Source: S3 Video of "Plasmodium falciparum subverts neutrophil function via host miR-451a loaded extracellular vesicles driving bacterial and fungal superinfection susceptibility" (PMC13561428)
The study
The authors isolate EVs released by red blood cells infected with Plasmodium falciparum, give them to neutrophils from healthy human donors, and test what the EVs and a microRNA they carry do to neutrophil functions, including migration and responses to microbes.

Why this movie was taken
It is the untreated (no EVs) condition of an assay in which neutrophils are loaded, at 2.5 million cells per mL, over live Candida albicans yeast patterned on glass in clusters of about 100 µm. A companion movie shows EV-treated neutrophils; another shows C. albicans alone. Blue: neutrophil nuclei (Hoechst). Violet/magenta: C. albicans (strain SC5314), which the methods say constitutively expresses a far-red fluorescent protein, although the caption says stained in violet dye. Single panel, one cluster, time-lapse with a 10x objective. One frame every 5 min; printed clock (h:m) from 00:00 to 09:55. Scale bar 50 µm.

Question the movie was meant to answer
How do untreated neutrophils and the C. albicans cluster behave over about 10 hours together, in position, extent and brightness of each signal?

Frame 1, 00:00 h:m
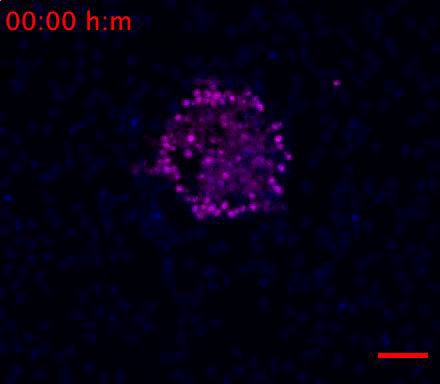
The system is a miniature infection site: a patch of live Candida albicans on glass, roughly 125 µm across, surrounded by human neutrophils that have had no contact with EVs. In other work, neutrophils recognise yeast wall β-glucan through receptors such as CR3 and Dectin-1. The first arrivals release LTB4 and chemokines that recruit more cells, and the resulting swarm seals the target and attacks it by phagocytosis, oxidants, granule proteins and sometimes NETs. Candida can escape by switching from round yeast to hyphae, which are too long to engulf. The experiment asks whether untreated neutrophils gather and contain the fungus over ten hours, as the baseline for EV-treated cells.

At the start, the two populations are still largely separate. The fungal far-red protein marks compact, rounded spots, brightest around the patch edge and dimmer inside. These are probably yeast bodies, but the absence of visible filaments does not exclude germ tubes: in the companion movie of Candida alone, transmitted light shows filaments that the far-red signal barely reveals, and patterned Candida without neutrophils can start germinating within 30 min (PMC7184738). One yeast-sized spot lies away from the patch. Hoechst shows many faint nuclei scattered across the surrounding glass, with no collar at the fungal border and only weak signal within it, so no swarm has formed. The few brighter nuclei may have more permeable membranes or more condensed DNA, but Hoechst alone cannot tell whether those cells are dying.

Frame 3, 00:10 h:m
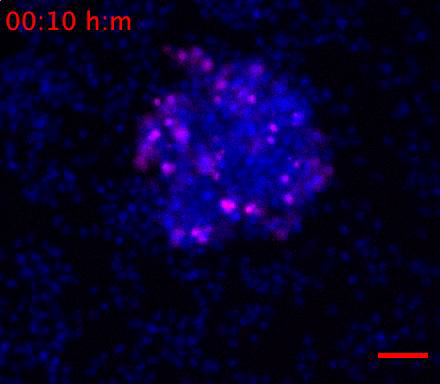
Neutrophils have swarmed onto the fungus within ten minutes. Hoechst signal first appears weakly among the yeast at 5 min, then fills most of the patch by 10 min as densely packed nuclei. Neutrophils typically crawl at 10-20 µm/min, so cells from up to about 100-200 µm away could arrive this fast, probably drawn by LTB4 relayed from the first responders. Nuclei outside the patch also brighten, so dye uptake or settling into focus probably adds to the rise, but their concentration over the target indicates real accumulation.

The yeast are being rearranged as well as covered. The even rim breaks into fewer, larger clumps, and the mixed cluster spreads from about 130 to 200 µm. Candida needs over an hour to divide, so growth cannot explain this; neutrophils are probably pulling yeast loose and carrying or engulfing them. Dimmer fungal signal in the interior fits displacement or overlying cells, and does not yet show killing. The lone outlying yeast is gone from its spot, perhaps picked up or detached.

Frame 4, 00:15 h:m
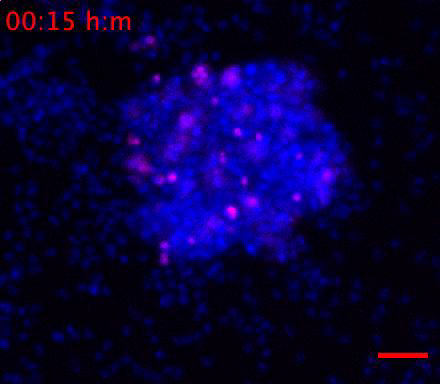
The swarm is still recruiting, but now mainly by packing cells into the cluster. Hoechst-labelled nuclei fill nearly all the gaps seen at 10 min, and the aggregate widens only modestly, from about 200 to 230 µm. Glass beside parts of its border is now nearly empty of nuclei, which suggests that nearby neutrophils have moved in, while many farther away remain scattered. Swarming neutrophils are known to amplify recruitment with LTB4, and that is probably happening here. Brighter Hoechst may also reflect cell stacking and continuing dye uptake, so it is not a direct cell count.

The fungus is less exposed: fewer bright yeast clumps remain, and several areas of fungal signal are diffuse and overlap nuclei. Engulfment or burial under neutrophils fits this better than killing, which would not be expected to erase a fluorescent protein so quickly. A small fungal group now lies about 30 µm beyond the border, probably carried out by neutrophils or detached. No filaments are resolved.

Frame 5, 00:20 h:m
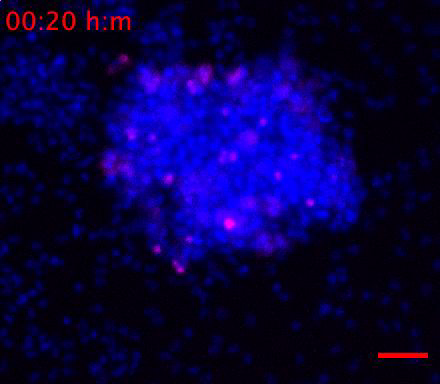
The swarm is still gaining cells and rearranging itself rather than settling into a fixed seal. Hoechst-labelled nuclei now form a nearly continuous mass through its centre, and it broadens from about 225 to 260 µm. Its height barely changes, and one lower flank has thinned, so neutrophils are probably shifting within the swarm as well as joining it. Nuclei have become sparser on the glass below, which fits continued recruitment, yet a dense group to the upper left remains separate, so attraction appears uneven.

Candida is being moved along with the neutrophils. Most fungal spots change position within five minutes, while the brightest stays within about 12 µm of its earlier place. The detached group, if it is the same one, has shifted roughly 30 µm and now lies closer to the border; neutrophil transport is likely, though drift is possible. Fungal signal is more muted and overlaps nuclei, consistent with burial or uptake but not proof of killing. No filaments are resolved.

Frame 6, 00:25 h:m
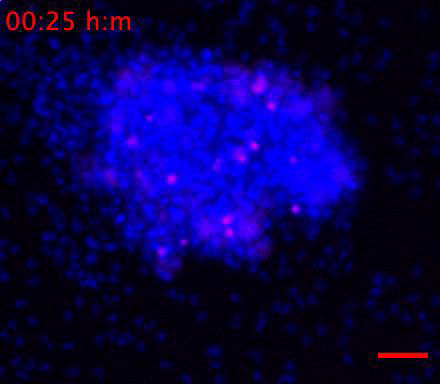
Neutrophils that had stayed apart are now being drawn in, so the swarm is recruiting most strongly from one side. The dense upper-left group has loosened, and its nuclei now spread up to the swarm border, largely closing the gap seen at 20 min. The thinned lower-left flank has also refilled. That group was probably late to respond rather than unresponsive, perhaps because the LTB4 relay had only just reached it.

The swarm's overall width stays near 260 µm while its cells redistribute. On the right, nuclei pack into a dense lobe, and a notch opens beside it along the lower edge. Neutrophil adhesion and crawling probably drive this local compaction.

The detached fungal group is no longer separate; faint fungal signal just inside the nearby border suggests the advancing swarm took it in. Several upper clumps are now diffuse, consistent with burial or uptake, while a few yeast barely move. The brightest spot now appears as two, more likely separated yeast than division within five minutes. No filaments are resolved.

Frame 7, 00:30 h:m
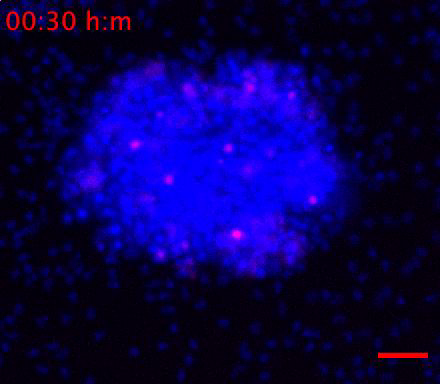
The swarm is consolidating from an irregular, lobed aggregate into a rounder mass as its late recruits join. The upper-left neutrophils have largely merged with it: their former ground is sparser, and the swarm's left border has advanced while its right edge has drawn back roughly 20 µm. Overall width is now about 280 µm with little change in height, so recruitment and inward packing are probably both at work. The dense Hoechst signal of the right lobe now continues across the centre, and the lower-right notch has partly filled, although a small indentation has opened along the top. Stacked cells probably explain much of this brightness.

Neutrophils are still shifting Candida locally. The yeast beside the notch now appears about 20 µm away, just inside the border, while two yeast on the left barely move. The paired spots now appear as one brighter spot, which supports rearrangement of yeast over division. Fungal signal persists without resolved filaments, so the fungus is increasingly enclosed, but killing remains unproven.

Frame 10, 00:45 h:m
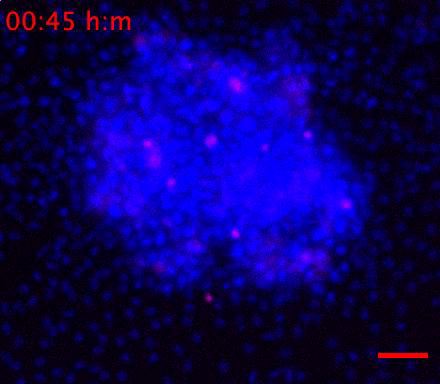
The swarm is loosening and spreading instead of continuing to round up, so the consolidation described at 00:30 was only transient. The densest Hoechst signal withdraws from the left and centre into the right half, leaving separate nuclei visible where they had merged. Overall width stays near 280 µm, but height grows from about 225 to 260 µm as neutrophils extend upward, and a gap opens along the lower edge by 45 min. Surrounding nuclei multiply on nearly all sides, including ground that had been sparse. New cells arriving or settling, outward migration from the swarm and continuing dye uptake could all contribute.

Candida moves outward too. One yeast-sized spot reaches the lower border at 35 min and lies outside it by 40 min, having shifted about 35 µm; neutrophil carriage is likely. Fungal signal beyond the top border at 40 min lies among neutrophils by 45 min. The formerly brightest spot stays put but dims, from burial, focus or damage. No filaments are resolved.

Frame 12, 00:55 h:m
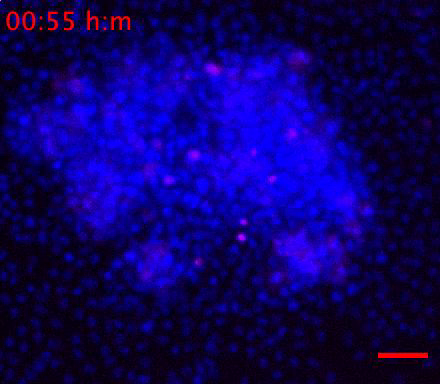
The swarm is loosening further into several neutrophil clusters, most of them with fungus inside. By 50 min an arm of nuclei reaches out at the upper left, where diffuse fungal signal has appeared; by 55 min more nuclei surround that signal, and the swarm's overall width has grown from about 285 to 350 µm. Below, the gap widens between two lobes that both contain fungal signal, and separate nuclei show through the thinning centre. Neutrophils carrying yeast outward may be seeding secondary swarms. In other work, GRK2 desensitisation arrests clustered neutrophils and stabilises their clusters, whereas cells lacking that brake roam between clusters (PMC8648768); this still-mobile swarm has probably not reached such an arrest. Nuclei also multiply on the glass below, from dispersal or continued arrival.

The yeast that left the lower border is probably the spot seen about 80 µm farther out at 50 min, then lost from view. That is roughly 16 µm/min, which supports neutrophil carriage, though drift is possible. Containment is therefore leaky, but no filaments are resolved.

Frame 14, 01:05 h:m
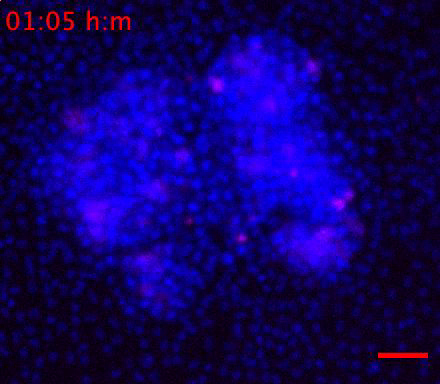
The swarm is splitting into competing centres rather than simply dispersing. A channel of sparse, separate nuclei opens at the upper centre by 01:00 and runs between the left and right neutrophil masses by 01:05. Within them, Hoechst and fungal signals become more concentrated together, especially in the lower-left core and lower-right lobe. Neutrophils are probably leaving the shared centre for nearby fungus-rich clusters, where contact and local LTB4 release would hold them.

The upper-left arm has not become the secondary swarm I suggested: it draws back, reducing overall width from about 365 to 325 µm. Its diffuse fungal signal shifts roughly 35 µm down into the left mass, probably pulled by attached neutrophils. The bright upper yeast likewise moves about 15 µm onto the edge of the right mass.

One yeast stays nearly fixed in the thinned centre, so clustering leaves some fungus less enclosed. No filaments are resolved, but short germ tubes could escape detection at this magnification.

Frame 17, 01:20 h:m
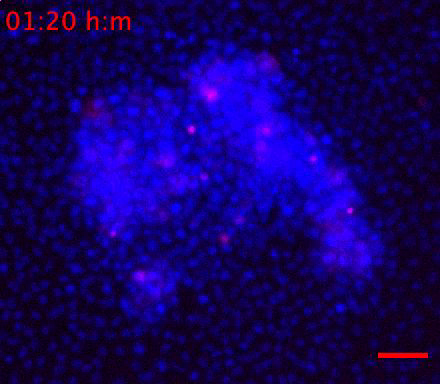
The swarm is sorting into fewer, more compact centres, with neutrophils leaving the ground between them. The lower-right lobe, which I had counted as its own centre, fuses with the right mass by 01:10, and together they stretch into one diagonal band. The left mass draws its outer border in by about 35 µm and concentrates along that flank, while the lower-left lobe shrinks into a small island that still holds fungus. Separate nuclei now carpet the middle, so cells probably remain there without stacking. Mutual adhesion and competing local attractant gradients could produce this.

Loose Candida is being recaptured. One yeast-sized spot, if the same throughout, travels about 75 µm from the centre to the left mass in 15 min, a plausible speed for a neutrophil carrying it. Another lies outside the right border at 01:15, and a similar spot is inside by 01:20. The bright upper yeast barely moves as neutrophils gather around it. No filaments are resolved, and persistent fungal fluorescence leaves killing unproven.

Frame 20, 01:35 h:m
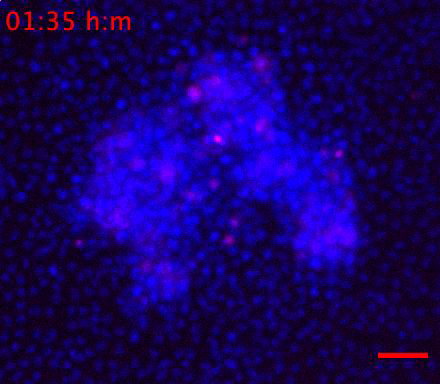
Neutrophils are still reshuffling between centres, so the sorting I described at 01:20 has not produced stable clusters. By 01:30 a bridge of nuclei joins the left mass to the lower-left island, and it persists at 01:35. Meanwhile the right band thins, showing separate nuclei along its length, while cells pack into a compact lower-right lobe. The fusion of that lobe with the band was therefore only partial. The right flank draws in by about 20 µm, narrowing the whole from about 310 to 290 µm, while the left flank retreats briefly and then returns to where it was. Local attractant sources that rise and fade, plus cell-cell adhesion, could drive this.

Candida is both gathered and lost. Diffuse fungal signal from the upper-left edge moves about 35-40 µm into the left mass. One yeast-sized spot leaves that mass's lower border, then reverses direction between 01:30 and 01:35; covering 20-30 µm per interval, it is more likely riding a neutrophil than drifting. Two central yeast barely move among sparse nuclei, perhaps adhering to glass. No filaments are resolved; fungal restraint is plausible but unproven.

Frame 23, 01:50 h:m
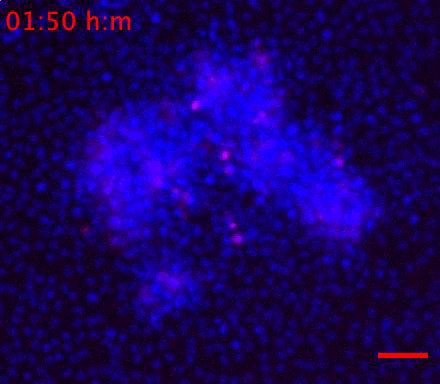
Neutrophils are still trading places between centres: the swarm rejoins itself on the right while its connection on the left weakens. The lower-right lobe packs back against the right band, and its lower border retreats nearly 30 µm, mostly after 01:45. Because its outer border advances about 15-20 µm, cells are probably moving within the mass rather than simply leaving it. The bridge to the lower-left island thins to separate nuclei by 01:50, so that link was temporary. Changing attractant gradients and adhesion between neutrophils could drive both shifts.

Candida is also being moved over short distances. Two central spots, if correctly followed, close from about 45 to 15 µm apart, probably pulled by neutrophils. The stray yeast moves farther from the left mass, pauses, then returns about 25 µm after 01:45, which strengthens the case for a neutrophil carrying it, although it is still outside. The lower central pair barely shifts. No filaments are resolved, but persistent fluorescence cannot show whether these yeast are viable.

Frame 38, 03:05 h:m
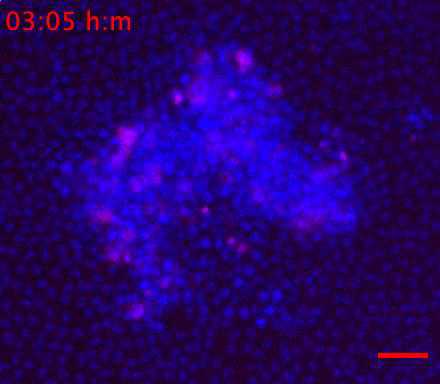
The separate neutrophil centres rejoin into one arch, while Candida becomes more conspicuous along its outer flank. Nuclei reconnect the left mass with the lower-left island by 02:15 and bridge more of the upper centre by 02:30. Both links remain at 03:05, so the regions exchange or share cells again, probably through adhesion and continuing local attractant signals. The left mass nevertheless becomes less densely stacked, with more separate nuclei visible.

Fungal patches enlarge and brighten, most steadily on the upper-left flank from 02:30, where one is about 30-35 µm long by 03:05. Seventy-five minutes allows some growth or a germ tube, but gathered yeast and thinner neutrophil cover fit equally well; a slight rise in far-red background may exaggerate the change. No individual hypha is resolved. The stray yeast seems to have been recaptured by 02:00, while the lower central pair stays nearly fixed. Neutrophils still concentrate around most fungus, but its growing visibility argues against assuming effective containment.

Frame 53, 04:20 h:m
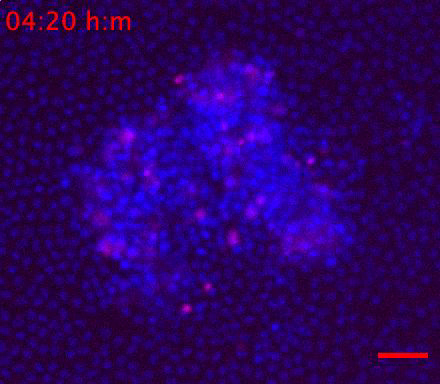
The swarm slackens into a looser, flatter gathering as its neutrophils begin to slow down, while Candida shows no sustained outgrowth in the far-red signal. Until about 03:20 almost every nucleus shifts between frames; by 04:20 about a quarter hold their place over five minutes, inside the swarm and on the glass around it alike. In other work, GRK2 desensitisation arrests clustered neutrophils (PMC8648768), but slowing this widespread could also reflect fading attractant, firmer adhesion or exhaustion. Separate nuclei replace much of the merged Hoechst signal in the left mass and right band, and more nuclei occupy the arch's hollow centre. The lower-left island fades, and the lower-right lobe spreads about 30 µm downward.

The growing upper-left fungal patch from 03:05 shrinks back to a compact spot with faint signal beside it, so gathered yeast or changing cover now explains it better than growth. Neutrophils probably still move yeast: one on the right shifts about 30 µm inward between 03:30 and 03:40, then stays at the border. Two others slip beyond the lower border by 04:20. The lower central pair becomes one elongated spot, either touching yeast or a short germ tube. Candida alone forms long hyphae within hours in the companion movie, so the compact signal here is consistent with restraint; it is weak evidence, because far-red shows thin hyphae poorly.

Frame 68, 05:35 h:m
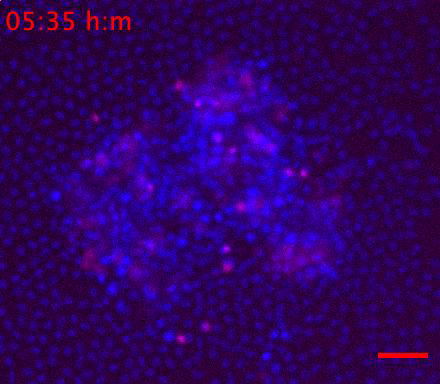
Neutrophils across the whole field are coming to rest without giving up the site. By 05:35 about half of the nuclei hold their place between frames, up from a quarter at 04:20, both over the fungus and on the surrounding glass. The merged Hoechst signal in the upper mass and right band also gives way to separate nuclei, yet the swarm stays near 290 µm wide. Because cells far from the fungus slow as well, weakening attractant relay, general adhesion or ageing of the cells fits better than contact with yeast alone. A few nuclei, including some at the margins, now stand out as bright and compact; condensed, dying neutrophils are possible, but Hoechst cannot settle it.

Candida stays mostly compact, and its transport slows too. The elongated lower central spot from 04:20 resolves by 05:10 into two spots about 17 µm apart, favouring two yeast over a germ tube. The two that escaped below move about 30 and 40 µm by 04:45, then nearly stop, probably because the neutrophils carrying them did. Another lies outside the upper-left border by 04:45 and shifts about 15-20 µm farther out. A roughly 35 µm elongated patch at the upper right, from about 05:05, could be aligned yeast or an early filament. Containment leaks, but sustained outgrowth is not evident.

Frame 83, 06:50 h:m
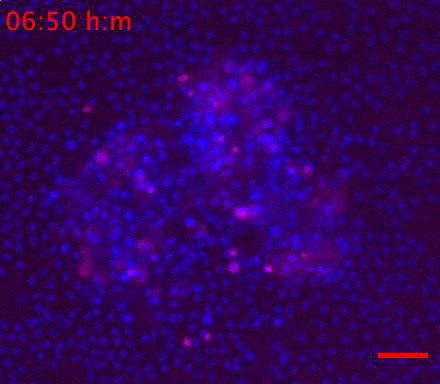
Most neutrophils have now nearly stopped crawling, although a few still handle yeast. From about 05:50 nearly 60% of nuclei hold their place between frames and the proportion rises little further, so the swarm is becoming a largely stationary layer. Hoechst signal loses more of its merged, stacked look in the upper mass and right band, and it dims in the lower-right lobe, while the swarm stays near 290 µm wide.

At the lower central pair, a bright nucleus lies beside the lower yeast at 06:25 and overlaps it by 06:40, when the yeast also shifts a few micrometres. This is consistent with fresh capture or engulfment, although overlap alone cannot show uptake. A yeast that appears beside the lower-right lobe by 05:50 holds still, shifts about 17 µm after 06:25, then stops, probably moved by a neutrophil.

The elongated upper-right patch first separates into two spots, which argues against the early filament I considered at 05:35; by 06:50, however, faint linear signals join these spots to a neighbouring patch. Short filaments, strung-out yeast or fungal signal outlining neutrophils are all possible. A central fungal spot brightens and lengthens to about 25 µm; adjoining yeast or a short filament could explain it. Other escaped yeast shift only slightly, and no extended outgrowth is evident.

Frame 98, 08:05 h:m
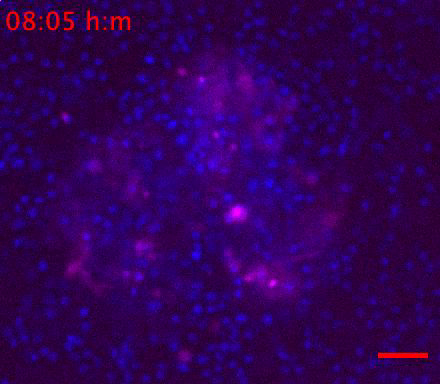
Individual neutrophils are disappearing across the field while Candida shows its first persistent filament-like signals. Roughly a third of the distinct Hoechst-labelled nuclei are lost between 06:50 and 08:05, over the fungus and on distant glass alike. The surviving nuclei keep their brightness and many stay in place, so cell-by-cell death or detachment fits better than general dye loss, defocus or dispersal. In a similar assay, visible nuclei declined at about 8 h as swarms released NETs (PMC7184738); no marker reports NETs here, and the faint haze over the upper and left masses does not establish them.

Linear fungal signals appear at several sites. At the upper right, an oblique bar joins neighbouring patches by 07:20 and persists. Just below it, a yeast pair becomes one body with a tail, which lengthens from about 20 to 40 µm by 08:05. A thin streak about 30 µm long lies inside the right flank from 07:30, and at the lower left fungal signal sharpens into a bent, branched trace. These fit hyphae emerging as containment weakens, though aligned yeast or stretched debris remain possible. The elongated central patch rounds into a bright body about 20 µm across by 07:10-07:30, favouring clumped or budding yeast over the short filament considered at 06:50.

Some neutrophils probably remain active: the upper-left stray yeast moves another 20-25 µm outward, with a nucleus beside it at 08:05.

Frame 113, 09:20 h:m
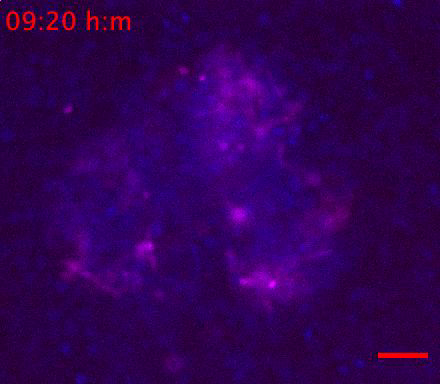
Candida filaments now lengthen at several sites while the remaining neutrophil nuclei vanish, which fits fungal escape as neutrophil control fails. At the upper right, the oblique branch sharpens and grows from about 40 to 50 µm, and the tailed body below it extends a process of about 60 µm that meets a short bar by 09:20. The lower-left trace grows from about 35 to 50 µm, and a short prong emerges from a neighbouring clump. The rounded central body begins to show a faint process, about 10 µm long, by 09:15. Persistence and extension strengthen the case for hyphae over aligned yeast, although individual cell walls are not resolved.

Hoechst-labelled nuclei fade mostly in place, even far from the fungus, and one by one: about half go within 10 min and most within 20 min, at times spread over nearly two hours. This argues against dispersal and against a uniform loss of dye. Diffuse Hoechst signal between the nuclei rises slightly meanwhile, so their DNA probably spreads rather than disappears, as lysis or NET release would do; in a similar assay, loss of visible nuclei tracked NET release (PMC7184738). The survivors also dim after about 08:35, so some dye loss or focal change may add, but the upper-left stray yeast stays sharp. Hoechst alone cannot identify the death pathway or show that hyphae caused it.

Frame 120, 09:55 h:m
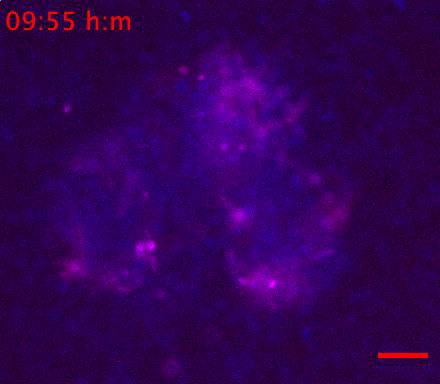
Candida keeps growing out from inside the swarm, with no visible neutrophil response. The rounded central body, which I had favoured as clumped or budding yeast, extends its thin process toward the upper mass, from about 10 µm at 09:20 to nearly 20 µm by 09:55. Its slow, steady extension, roughly 0.2-0.3 µm/min along one line, suits a hypha far better than neutrophil carriage. The upper-right branch lengthens only slightly. The lower-left trace breaks up into patches, so its 50 µm length at 09:20 may have been partly aligned fungus rather than one filament. A clump in the left mass resolves into two rounded bodies, either separating or budding yeast.

The upper-left stray yeast no longer moves, and the last distinct nuclei fade into a persistent haze, consistent with neutrophils becoming inactive or dying, though dye loss or defocus may contribute. Untreated neutrophils therefore swarmed within minutes and coincided with hours of little outgrowth in far-red, but the fungus was not eradicated.

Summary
Untreated neutrophils treat a patch of Candida yeast as an infection site. In other work, they sense fungal wall glucans and relay LTB4 to recruit more cells; neither signal is imaged here. At 00:00 the yeast patch, about 125 µm across, has no neutrophil collar. By 00:10 Hoechst-labelled nuclei crowd it, and by 00:30 the swarm is about 280 µm wide and has absorbed late arrivals. The neutrophils also break up the patch and probably carry yeast, some of which escape and are recaptured. From 00:45 the swarm loosens, and it separates into shifting, fungus-rich centres (01:05-01:50) that rejoin as an arch by 03:05. It then unstacks into a thinner layer, and between about 03:30 and 06:00 crawling slows across the whole field until most nuclei hold their place. Candida stays mostly compact in far-red until about 07:00. Filament-like signals then appear at several sites, first at the upper right, and some extend through 09:55. From about 07:00 nuclei vanish one by one, mostly in place. Recruitment was therefore prompt and growth probably restrained for hours, but the fungus was not eradicated.

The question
The movie answers this partly. Position and extent are clear: neutrophils gather on the cluster within 10 min, reach about 280 µm by 00:30, split into centres by 01:20, and hold roughly the same site, about 290 µm wide, in a looser layer at 05:35. Fungal signal starts as a compact patch, becomes scattered and partly masked at 00:30, and ends spread through the former swarm at 09:55, with probable filaments. Brightness is less certain. Hoechst rises and saturates, then falls; fungal signal dims early and persists late. Dye uptake, cell stacking, focus and rising far-red background prevent these changes from measuring cell number, killing or fungal mass. Far-red also shows thin hyphae poorly: in the companion movie of Candida alone, transmitted light shows filaments that the fluorescence misses for hours, so early germ tubes could be hidden here. One cluster cannot show typical behaviour or an EV effect.

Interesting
First, the swarm splits and reconnects (01:05-03:05), then its neutrophils come to rest (about 03:30-06:00). Competing local attractant sources could drive the splitting. In other work, GRK2 arrests clustered neutrophils and stabilises clusters (PMC8648768), which could explain the later arrest, but cells far from the fungus stop too, so fading attractant or exhaustion is as likely. The EV-treated companion also slows over these hours. LTB4-receptor or GRK2 inhibition with cell tracking, and neutrophils without Candida, could separate these.

Second, neutrophils seem to disperse yeast as well as gather them: one spot reverses direction (01:30-01:35), and others leave the border by 04:20 and stop as crawling slows. Transport might seed infection beyond the original focus. I am moderately confident of carriage, but identities are uncertain at five-minute intervals. Faster imaging with a neutrophil membrane label and a fungal viability reporter would show who carries live yeast.

Third, probable hyphae extend while nuclei vanish even far from fungus (07:20-09:55). Surviving nuclei keep their brightness until after 08:20, and neighbours vanish at different times, so death or lysis with spreading DNA fits better than uniform dye loss. A similar assay linked loss of nuclei at about 8 h to NET release that restricts the fungus (PMC7184738). Here hyphae may kill neutrophils, failing neutrophils may permit escape, or both may coincide; the EV-treated companion loses nuclei on a similar schedule. A cell-impermeant DNA dye, NET markers, neutrophils without Candida, and a hypha-defective strain would separate these explanations.

